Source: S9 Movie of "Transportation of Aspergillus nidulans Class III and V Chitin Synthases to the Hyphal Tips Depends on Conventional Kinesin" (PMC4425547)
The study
The authors film GFP-tagged chitin synthases (membrane proteins that make cell-wall chitin) in living hyphae, and compare wild type with strains lacking one of two microtubule motors, KinA (kinesin-1) or UncA (kinesin-3).

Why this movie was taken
It shows GFP-CsmA in the uncA-deletion strain, which lacks kinesin-3. CsmA is a class V chitin synthase with a myosin motor-like domain; GFP is at its N-terminus and it is expressed from the alcA promoter in glycerol medium. Single fluorescence channel, displayed with inverted contrast, so darker means more GFP signal. One panel, with one hypha lying roughly horizontally and its tip at the right. Wide-field microscopy, 63x oil objective, 200 ms between frames, about 60 s in total. The clock (seconds) and a 5 µm scale bar are printed sideways at the left.

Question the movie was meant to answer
Where is the GFP-CsmA signal in a hypha without UncA, and does any of it move along the hypha, in which direction and how often?

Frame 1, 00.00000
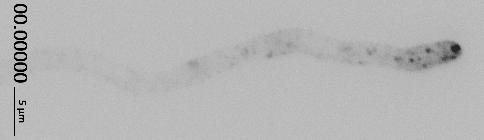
An *Aspergillus* hypha extends only at its apex, so it must keep delivering wall-building enzymes there. CsmA is one of these: a membrane-embedded class V chitin synthase that rides in secretory vesicles and, once in the plasma membrane, makes chitin for the new wall. From other work, microtubules are the long-distance tracks, with most plus ends facing the tip in the apical compartment. Kinesins carry cargo toward the tip and dynein carries it back, while actin and CsmA's myosin motor-like domain help to concentrate or hold the enzyme at the apex. Vesicles gather there in the Spitzenkörper before fusing. This strain lacks the kinesin-3 UncA, so the test is whether CsmA still reaches the tip and still travels along the hypha.

At the start, the hypha is clearly still polarised: GFP-CsmA is concentrated in a compact spot about 1 µm across at the extreme apex, probably the Spitzenkörper with adjoining membrane. UncA is therefore not strictly required for apical accumulation. Discrete puncta fill roughly the last 6 µm, and fainter ones are scattered nearly 30 µm back over weak diffuse signal. These could be vesicles, endosomes or Golgi-type compartments, and some diffuse signal may be out of focus. A single frame cannot show whether any are moving.

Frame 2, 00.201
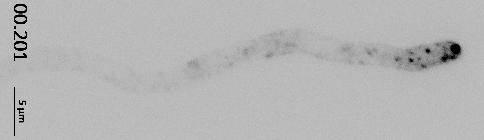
The CsmA compartments that can be matched between frames stay essentially where they were. The distinct puncta in the last 6-7 µm and the larger, fainter bodies farther back shift by no more than about 0.2 µm, in no shared direction. In other work, fast microtubule motors in this fungus move at roughly 2-3 µm/s, which would carry cargo about 0.4-0.6 µm in 200 ms. These puncta were therefore probably not on a fast run just now; they may be tethered, pausing or slow-moving Golgi-type compartments. So short an interval cannot show that transport is lost without UncA, and small, dim vesicles could escape detection.

CsmA remains concentrated at the apex. The apical spot and the small cluster just behind it look crisper and darker, but so do the other puncta near the tip, so a slight focus or image-quality change is likelier than newly delivered enzyme.

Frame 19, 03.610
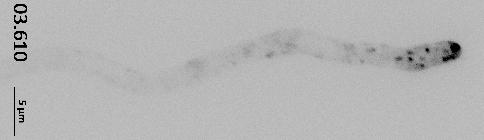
CsmA-bearing compartments behind the tip mostly hold their positions, while those closest to the apex rearrange. Over 3.4 s, a cargo running steadily at the 2-3 µm/s known for fast motors here would cover about 7-10 µm. Yet the prominent puncta in the last 6-7 µm, and several fainter bodies farther back, remain recognisable within a few tenths of a micrometre. This strengthens the view that they are tethered, confined or slow-moving, possibly Golgi-type or endosomal compartments. The one exception is faint: a diffuse patch of CsmA slides tipward from about 7.8 to 6.4 µm behind the tip between 2.4 and 3.6 s, at roughly 1 µm/s, and reaches the punctum there. It is probably a dim carrier or vesicle group on a short run, perhaps pulled by a motor other than UncA, but it is close to the limit of detection.

CsmA stays strongly concentrated at the apex throughout. Late in the interval, the small cluster just behind the apical spot becomes a short streak along one flank, reaching toward the apex. The compartments may be shuffling locally, perhaps on actin or near the membrane, but a focus change could contribute, and neither delivery nor fusion is demonstrated.

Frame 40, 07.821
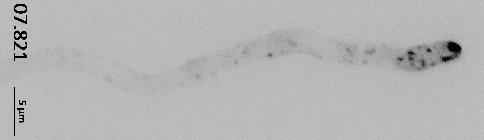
CsmA stays concentrated at the apex while most of its subapical compartments jostle rather than travel. A clear punctum about 20 µm behind the tip holds its place for over 4 s, and most puncta in the last 6-7 µm shift by only a few tenths of a micrometre. There is a brief exception. The punctum about 6.4 µm back darkens as the faint patch that was sliding tipward reaches it, then stretches toward the tip by about 4.4 s. A strand of signal next links the puncta about 5 and 4 µm back from about 4.6 to 5 s. CsmA may thus pass tipward over a micrometre or two, at about 1 µm/s, by a carrier moving through the group or by tubules between neighbours; the puncta themselves stay. Much farther back, about 37-40 µm from the tip, a very faint spot may slip away from the tip between about 5.6 and 7.4 s, too near the noise to count securely.

The streak just behind the apex persists and ends as a roughly 1 µm bar along one flank, now more clearly separated from the apical spot. It is probably a cluster of compartments held near the cortex, perhaps by actin; the frames show no clear merger with the apical pool. The tip does not measurably advance, but at typical growth rates too little extension would be expected to see.

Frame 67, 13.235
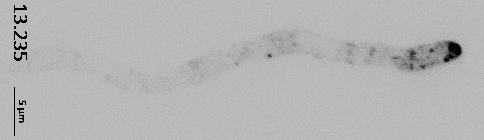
The CsmA pool at the apex broadens, and the cluster just behind it closes up against it. The pool's area grows by about a fifth between 8 and 13 s, more than the slight brightening of the puncta behind it, so focus alone is a weaker explanation than local gathering. The roughly 1 µm flank bar shortens and shifts a few tenths of a micrometre tipward, and from about 11.4 s it abuts or overlaps the apical signal. This could be local delivery, perhaps along actin with help from CsmA's myosin motor-like domain, but wide-field overlap cannot distinguish fusion from compartments lying side by side. The apical pool thus persists without UncA, possibly with short-range supply.

Farther back, the larger compartments still do not travel. The punctum about 20 µm from the tip has now stayed put for more than 9 s, and the groups 8-12 µm back keep their places. Within the last 6-7 µm, several puncta dim and one on the flank briefly darkens near 12.4 s, which may reflect movement through the focal plane or local exchange. No long-range run can be followed in either direction, although faint, fast vesicles remain possible.

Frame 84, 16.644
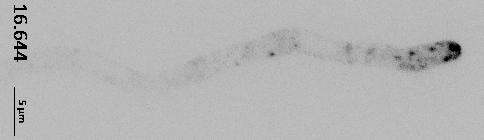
CsmA stays pooled at the apex while its compartments behind the tip continue to make only short, local movements. The clear punctum about 20 µm back, previously stationary, creeps roughly 0.2 µm tipward over 3.4 s and ends slightly elongated. That is far slower than a fast kinesin or dynein run and close to the limit of what can be measured, so it probably reflects confined motion or cytoplasmic drift. The groups 8-12 µm back hold their places, and no long-range run in either direction can be followed.

Within the last 6-7 µm, two puncta along one flank fade into a patchier signal, while another about 3 µm behind the tip stays put and becomes clearer on the opposite side. Compartments moving in depth or rearranging could explain this; the frames do not show where they go. The apical pool ends less uniform, with the flank cluster still beside it, which gives no support for complete fusion. Apical retention without UncA therefore continues, but its supply route remains unresolved.

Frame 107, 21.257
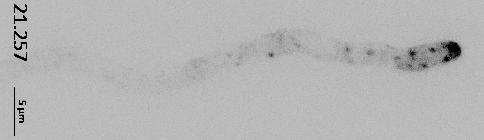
CsmA compartments remain confined rather than travelling. The punctum about 20 µm behind the tip ends roughly 0.1 µm farther back, undoing much of its earlier tipward creep. That creep therefore now looks like positional jitter, not slow directed transport. The two groups about 9 and 12 µm back keep their places and end as more compact spots, perhaps as compartments came into focus or drew together. The puncta about 3 and 5 µm behind the tip also stay put.

Along one flank, a punctum about 4 µm behind the tip becomes distinct by about 18.9 s and then remains in nearly the same place. No incoming run can be followed, so it could have risen into focus, clustered locally or arrived unseen.

The apical pool persists without UncA. It shrinks slightly near 18 s and then ends broader and denser, with signal linking it to the flank cluster along the tip membrane. This may be redistribution within the Spitzenkörper region, but the puncta behind it also brighten slightly in the last frames, neither fusion nor new delivery is shown, and dim, fast vesicles could still be missed.

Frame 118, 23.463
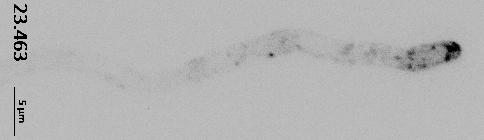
CsmA stays pooled at the apex without UncA, and its larger compartments still only jostle locally. The punctum about 20 µm behind the tip has not measurably moved, so it has now held its place for nearly 20 s, as expected for a tethered or confined compartment rather than active motor cargo. No run can be followed in either direction.

The groups about 9 and 12 µm back become diffuse again, so their earlier compaction was more likely a focus effect than compartments drawing together. Nearer the tip, the puncta about 3 and 5 µm back remain recognisable until about 23.1 s, then weaken within 0.4 s. The flank punctum about 4 µm back also fades, while another about 5 µm back becomes clearer. Compartments shifting in depth could explain this, though unseen departures remain possible.

The apical pool ends patchier, with signal linking it to the flank cluster. This fits continued local rearrangement, without establishing delivery or fusion.

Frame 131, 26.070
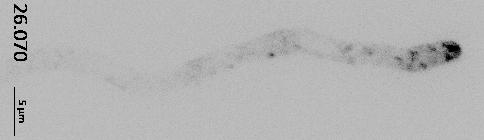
CsmA keeps its apical pool without UncA, and most compartments behind it still only jostle in place, but one now creeps steadily away from the tip. The compartment about 24 µm back, previously steady for several seconds, can be followed from about 24 s as it shifts some 0.6 µm rearward while dimming. At about 0.3 µm/s this is roughly a tenth of fast dynein speed, so weak or intermittent motor pulling, or a slow drag by moving cytoplasm or membrane, would fit better than a normal run. The punctum about 20 µm back stays fixed, so the whole cytoplasm is not drifting.

The flank punctum about 4 µm behind the tip, which had faded, is distinct again by about 25.3 s in nearly the same position. This makes a shift in depth or focus a better explanation for its earlier fading than departure along a track. The groups about 9 and 12 µm back also end as compact spots again, so their repeated sharpening probably has the same cause. The compartment about 5 µm back ends as a short streak lying across the hypha rather than along it, perhaps by reshaping or by overlap with a neighbour; this is not a tipward run. The apical pool stays bordered by the flank cluster, with no visible incoming cargo.

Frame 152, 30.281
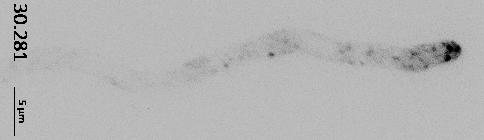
CsmA remains pooled at the apex without UncA, while the compartment about 24 µm back continues its slow movement away from the tip. It covers another 0.6 µm or so by about 28 s, still at about 0.3 µm/s, then stops and becomes more distinct for the rest of the interval. The whole creep adds up to about 1.2 µm in roughly 4.5 s. It is much slower than a typical fast dynein run and then stops, so brief motor pulling, local cytoplasmic flow or tethered movement could each explain it.

The punctum about 20 µm back still holds its place, and no long run toward the tip can be followed. The compartments 3-5 µm behind the tip stay roughly in position but end fainter. At the apex, the pool first swells at about 26.5-28 s into a broad mass running into the flank cluster, while the puncta behind change little. It then breaks into separate patches, and the flank cluster condenses into a rounded spot from about 28.9 s. The joining was therefore reversible, which fits close packing of neighbouring vesicle clusters better than fusion; a small focus shift may contribute.

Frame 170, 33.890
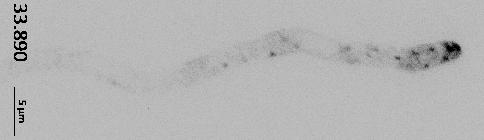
CsmA regathers at the apex without UncA, with no long-range cargo seen arriving to account for it. By about 31.5 s the patches of the apical pool have closed into one dense spot, and the rounded flank cluster behind it becomes smaller and less distinct. Vesicles already held in the Spitzenkörper region are probably regrouping, perhaps on actin. Some flank cargo may have joined the pool, but a focus shift could look the same, and fusion is not shown.

The puncta about 3-7 µm behind the tip keep their places and sharpen again, so their previous fading was probably not departure. The compartment about 24 µm back also stays within about 0.1 µm, so its earlier backward creep has not resumed as a sustained run. The punctum about 20 µm back shifts under 0.2 µm, within its usual jitter. A faint streak about 36 µm back varies in clarity without travelling. Dim, fast vesicles remain possible.

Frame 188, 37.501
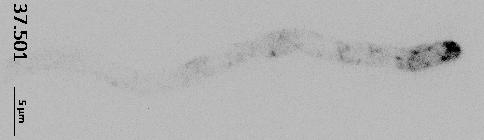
CsmA ends in what looks like a broader, denser pool at the apex without UncA, but the puncta behind it brighten over the same few frames, so image quality or focus probably accounts for part of this. The flank cluster stays distinguishable beside the pool throughout, joined to it by a paler bridge of signal at 37.5 s. Compartments already near the tip may be drawing together, perhaps on actin, but no cargo can be followed in from farther back and no fusion is shown.

Behind the apex, the puncta about 3-5 µm back keep their places until roughly 36 s, then mostly soften into patchier signal, as they have before without departing. The group about 12 µm back ends as an arc lying partly across the hypha, which suggests reshaping or neighbours in a new focal plane rather than a run.

The compartment about 24-25 µm back dims from about 35.7 s and can be followed as it shifts about 0.5 µm toward the tip by 37.5 s, again at about 0.3 µm/s. It has now undone nearly half of its earlier 1.2 µm creep away from the tip, which favours slow wandering over one-way transport. The punctum about 20 µm back still holds its place.

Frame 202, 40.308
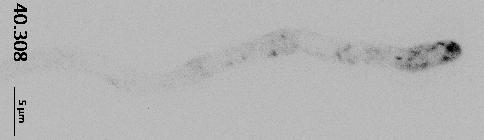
CsmA's apical pool loosens again without UncA, and the bridge of signal to the flank cluster fades, leaving a clear separate spot about 1.5-2 µm behind the tip by about 38.5 s. The two had therefore only been close neighbours, with no sign of fusion. On the opposite flank, a short streak of signal extends back from the apical spot by about 39.3 s and remains at the end. Compartments held near the cortex, perhaps on actin, could be regrouping there, although outward movement from the pool cannot be followed.

The puncta about 3-6 µm back become distinct again near their former positions, which again fits depth or focus changes better than departure. The punctum about 20 µm back still holds its place, and the faint one about 24 µm back persists without a sustained run. A spot about 18 µm back becomes clearer at the end with no visible approach. No long-range transport is seen in either direction, though dim, fast vesicles could escape detection.

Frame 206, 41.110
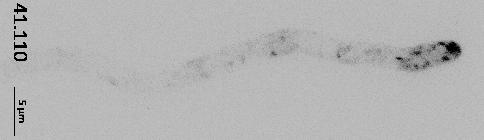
CsmA stays in its apical pool without UncA, and its compartments hold their places over this 0.8 s. A cargo running steadily at 2-3 µm/s would have covered about 1.6-2.4 µm, yet the puncta about 18, 20 and 24 µm behind the tip and the group near 12 µm show no comparable displacement. These compartments still look tethered or confined, though dim, fast vesicles remain possible.

At the apex, the flank cluster remains a separate spot about 1.5-2 µm back, and the short streak on the opposite flank persists, still reaching the apical pool. Both patches have therefore lasted more than a second, so they are probably compartments held near the cortex rather than vesicles passing through. The pool and the puncta about 3-7 µm back end darker and crisper together, which fits a small focus change better than new enzyme arriving, as no incoming cargo can be followed.

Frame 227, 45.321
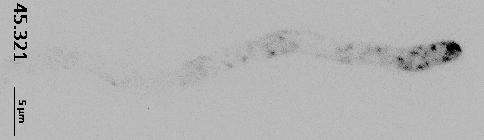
CsmA stays pooled at the apex without UncA, while two dim compartments in the subapical shaft make slow, opposite movements. A faint spot about 31 µm back, near one flank, moves tipward by about 1.2-1.6 µm over the interval; most of that comes between 43.1 and 44.7 s, at roughly 0.6-0.7 µm/s. Another, about 27 µm back, slides a little under a micrometre away from the tip before fading by about 43.5 s. Both are several times slower than fast motor runs, so CsmA compartments can still be displaced along the hypha without UncA, perhaps by another motor or by local cytoplasmic movement, but they do not travel far.

The larger compartments stay put: the punctum at about 20 µm has held its place for over 40 s, the faint pair about 22-24 µm back shifts by only about 0.2 µm, and the streak about 36 µm back does not travel. The arc about 12 µm back breaks into weaker spots while the group near 9 µm sharpens, probably through local reshaping or movement in depth. Nearer the tip, the flank cluster ends as patchy signal bordering the pool, and a punctum about 3 µm back becomes distinct by about 44.5 s without a visible approach. Long-distance supply remains undetected rather than excluded.

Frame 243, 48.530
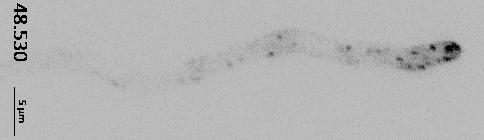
CsmA stays pooled at the apex without UncA. The pool's centre shifts back by only about 0.1 µm, but its densest part now lies away from the extreme tip, which ends paler, while the flank cluster about 1.5 µm back is again a distinct spot by the end. Its loss of outline in the last interval was therefore probably another reversible overlap or focus change, not fusion. Vesicles may be repacking within the Spitzenkörper region, perhaps on actin, but the frames show neither secretion nor new delivery.

Behind the apex, the punctum about 3 µm back holds its place, and the compartments 4-7 µm back stay recognisable while varying in clarity. The group near 12 µm gathers into a compact spot as that near 9 µm softens, the opposite of before, so local reshaping or movement in depth remains more likely than exchange between them. The punctum about 20 µm back shifts by less than 0.2 µm, and the streak about 36 µm back stays put. No long-range run can be followed in either direction, though dim, fast vesicles could still be missed.

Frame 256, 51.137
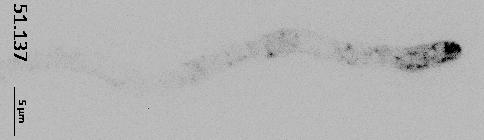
CsmA's apical pool broadens moderately without UncA and reaches back toward the extreme tip, which had looked paler; its centre shifts about 0.15 µm tipward. The abrupt darkening in the last frame is shared by the puncta behind the apex, so that final step is more likely a change in focus or image quality than enzyme packing together. The flank cluster about 1.5 µm back becomes a thinner streak bordering the pool. Vesicles already in the Spitzenkörper region are probably repacking; no cargo can be followed in, so net delivery is not shown.

The punctum about 3 µm back holds its place until about 50.7 s, then weakens, and the compartments 4-6 µm back end as finer, patchier spots near their former positions, again fitting shifts in depth or focus. The compact group near 12 µm softens at about 49.3-49.7 s and sharpens again in place. The punctum about 20 µm back remains fixed, and the one about 19 µm back varies in clarity without visibly departing. Long-distance transport therefore remains undetected in either direction.

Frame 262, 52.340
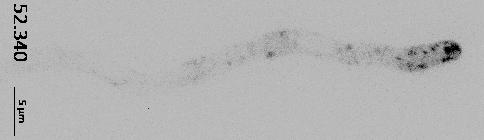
CsmA's apical pool changes little without UncA: it is slightly paler than at 51.1 s, but the signal in the puncta behind it falls at the same time, so this is better explained by focus or image quality than by enzyme leaving. The pool still has a strong spot near the apex, with smaller signal along the flank behind it. No CsmA can be followed leaving the pool, and secretion is not shown.

The compartments 3-6 µm behind the tip stay near their former positions and end as rounder, more separate spots. One about 18 µm back also becomes clearer with no visible approach, so a small focus change probably contributes. A steady run at 2-3 µm/s would cover about 2.4-3.6 µm in this time, yet the puncta about 12, 20 and 24 µm back hold their places. They still look tethered or confined, and no long-range run is seen in either direction, although dim vesicles could be missed.

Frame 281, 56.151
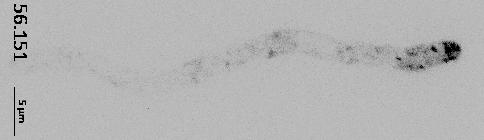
CsmA packs into a dense pool at the apex again without UncA. The pool stays lobed until about 55.5 s, then ends broader and darker, with flank signal still bordering it. The puncta about 3 and 6.5 µm behind the tip sharpen at the same time and in place, so a small focus change probably contributes. Local repacking in the Spitzenkörper region is also possible, but no incoming cargo can be followed.

Farther back, the faint compartment about 18 µm behind the tip appears to creep some 0.5-0.6 µm away from the tip, mostly before 55 s. At roughly 0.2 µm/s, this is about a tenth of fast motor speed. Spots here have faded and reappeared before, so it may be confined wandering or two neighbours changing in clarity. The punctum about 20 µm back stays fixed beside it, which argues against bulk cytoplasmic drift. The streak about 36 µm back fades in place. No long-range run is seen in either direction, though dim, fast vesicles could still be missed.

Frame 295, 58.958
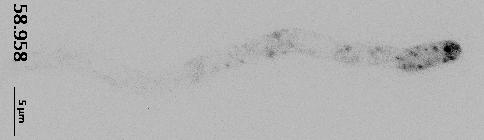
CsmA stays pooled at the apex without UncA but becomes less evenly packed. The pool is lobed by about 58 s, with its main mass lying more than a micrometre behind the extreme tip and reaching across to the flank cluster. It looks like one compact, rounded spot only at the very end, when the puncta about 3 and 6.5 µm back weaken too without leaving their places. That last appearance is therefore probably a momentary focus or image-quality change, while the lobed arrangement fits vesicles spread within the Spitzenkörper region. Secretion or departure is not shown.

Farther back, the groups near 9 and 12 µm and the punctum about 19 µm back sharpen in place, while the one at 20 µm has kept its position for nearly the whole movie. The streak about 36 µm back reappears at its old site by 56.6 s, then fades again, so its earlier fading was not loss of a travelling cargo.

Over about 59 s, then, apical accumulation has persisted without UncA, with no sustained fast run in either direction. Resolved compartments look confined or creep slowly; delivery by dim, fast vesicles, perhaps carried by another motor, remains possible. This strain alone cannot show whether transport is reduced from wild type.

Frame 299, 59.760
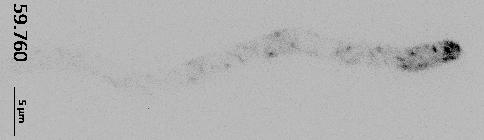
CsmA's apical pool ends lobed and irregular without UncA: several patches lie side by side across the tip and run into the flank cluster, all still confined to the apex. The arrangement hardly changes in this 0.8 s beyond small changes in clarity. Vesicles spread through the Spitzenkörper region, or a slight focus change, would explain this better than secretion, since no CsmA can be followed leaving.

The compartment about 3 µm back becomes a distinct short streak without leaving its place, while those 5-6.5 µm back blur into patchier flank signal. The puncta about 12, 19 and 20 µm back hold position, although a steady 2-3 µm/s run would cover 1.6-2.4 µm here. The faint streak about 36 µm back is visible again at its old site, consistent with a stationary structure near the detection limit.

The movie thus supports UncA-independent apical retention of CsmA, with no sustained fast run in either direction. Whether dim, fast vesicles, perhaps carried by KinA, maintain the pool remains unresolved.

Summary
An *Aspergillus* hypha grows at its tip, so wall-building enzymes such as CsmA must reach and be retained there. From other work, kinesins and dynein carry cargo over long distances on microtubules, kinesin-3 and dynein move early endosomes in both directions [PMC4148197], and the related chitin synthase ChsB is described as reaching the apex by kinesin-1 [PMC10163080]. Actin and CsmA's myosin motor-like domain help retain the enzyme. Without UncA, CsmA stayed pooled in the last 1-2 µm throughout, probably in the Spitzenkörper and adjoining membrane. The pool began as a compact spot, broadened by about 12 s, swelled and joined the flank cluster near 27 s, and separated again by 29 s. It ended as several lobes, with its centre some 0.2-0.3 µm farther from the tip than at the start. The flank cluster repeatedly abutted the pool but became distinct again, so close packing explains this better than fusion. Several shorter tightenings (near 37.5 and 51 s) coincided with brightening of the puncta behind, so focus or image quality explains part of them. Compartments behind the apex mostly jostled; the one 20 µm back stayed within about 0.4 µm for 60 s. Others crept: about 1.2 µm away from the tip at 24-28 s (nearly half undone by 37.5 s), 1.2-1.6 µm tipward at 41-45 s, and 0.5 µm away at 52-55 s. The tip did not measurably advance.

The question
Location is clear: without UncA, GFP-CsmA is concentrated at the apex, with puncta in the last 6-7 µm and sparser, fainter ones farther back. For movement, there was no sustained fast run along the shaft in either direction in about 60 s. What remained was slow creeping in both directions, mostly at 0.2-0.7 µm/s, plus one faint patch that slid about 1.5-2 µm tipward at roughly 1 µm/s into the subapical puncta (2.4-4.4 s). In the wild-type movie of the same enzyme, compartments run at about 1.5-3 µm/s, often reversing; the same search over the shaft more than 7 µm from the tip finds at least ten runs in each direction in 60 s, and none at that threshold here over a longer stretch. The comparison strongly suggests that UncA is needed for these fast, bidirectional runs, probably of endosome-like compartments, but not for apical accumulation. Test spots about as bright as the dimmer wild-type carriers were mostly recovered, but fainter vesicles would be missed, so a separate supply by small carriers, perhaps on KinA, is not excluded. This is one hypha per strain, and the two movies may differ in expression and display scaling.

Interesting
1. Fast movement in both directions is missing, although a kinesin-3 drives only tipward travel. Perhaps few compartments reach the microtubule plus ends where dynein loads them, or the two motors depend on each other. Confidence is moderate for the loss and low for the cause; co-imaging an early-endosome marker and dynein in this strain would test it.

2. The apical pool spreads into lobes and repeatedly touches the flank cluster. Vesicles may exchange reversibly between the Spitzenkörper and a cortical store. Confidence is low to moderate, since focus shifts could mimic part of this. Fast z-stacks with a Spitzenkörper or actin marker, and photobleaching of the pool, would test it.

3. The compartment 20 µm back stays fixed while the one 24 µm back creeps away and partly returns. The first may be tethered Golgi, an endosome or a cortical membrane patch; the second shows that slow displacement does not need UncA. I am confident of the movements, not of the identities. Co-imaging Golgi, endosome and eisosome markers, then depolymerising actin or microtubules, would help.

4. A region about 13-16 µm back remains poor in CsmA and puncta. A nucleus or vacuole could exclude the compartments there, although hyphal depth may contribute. Confidence is low; a nuclear or vacuolar marker would test this.

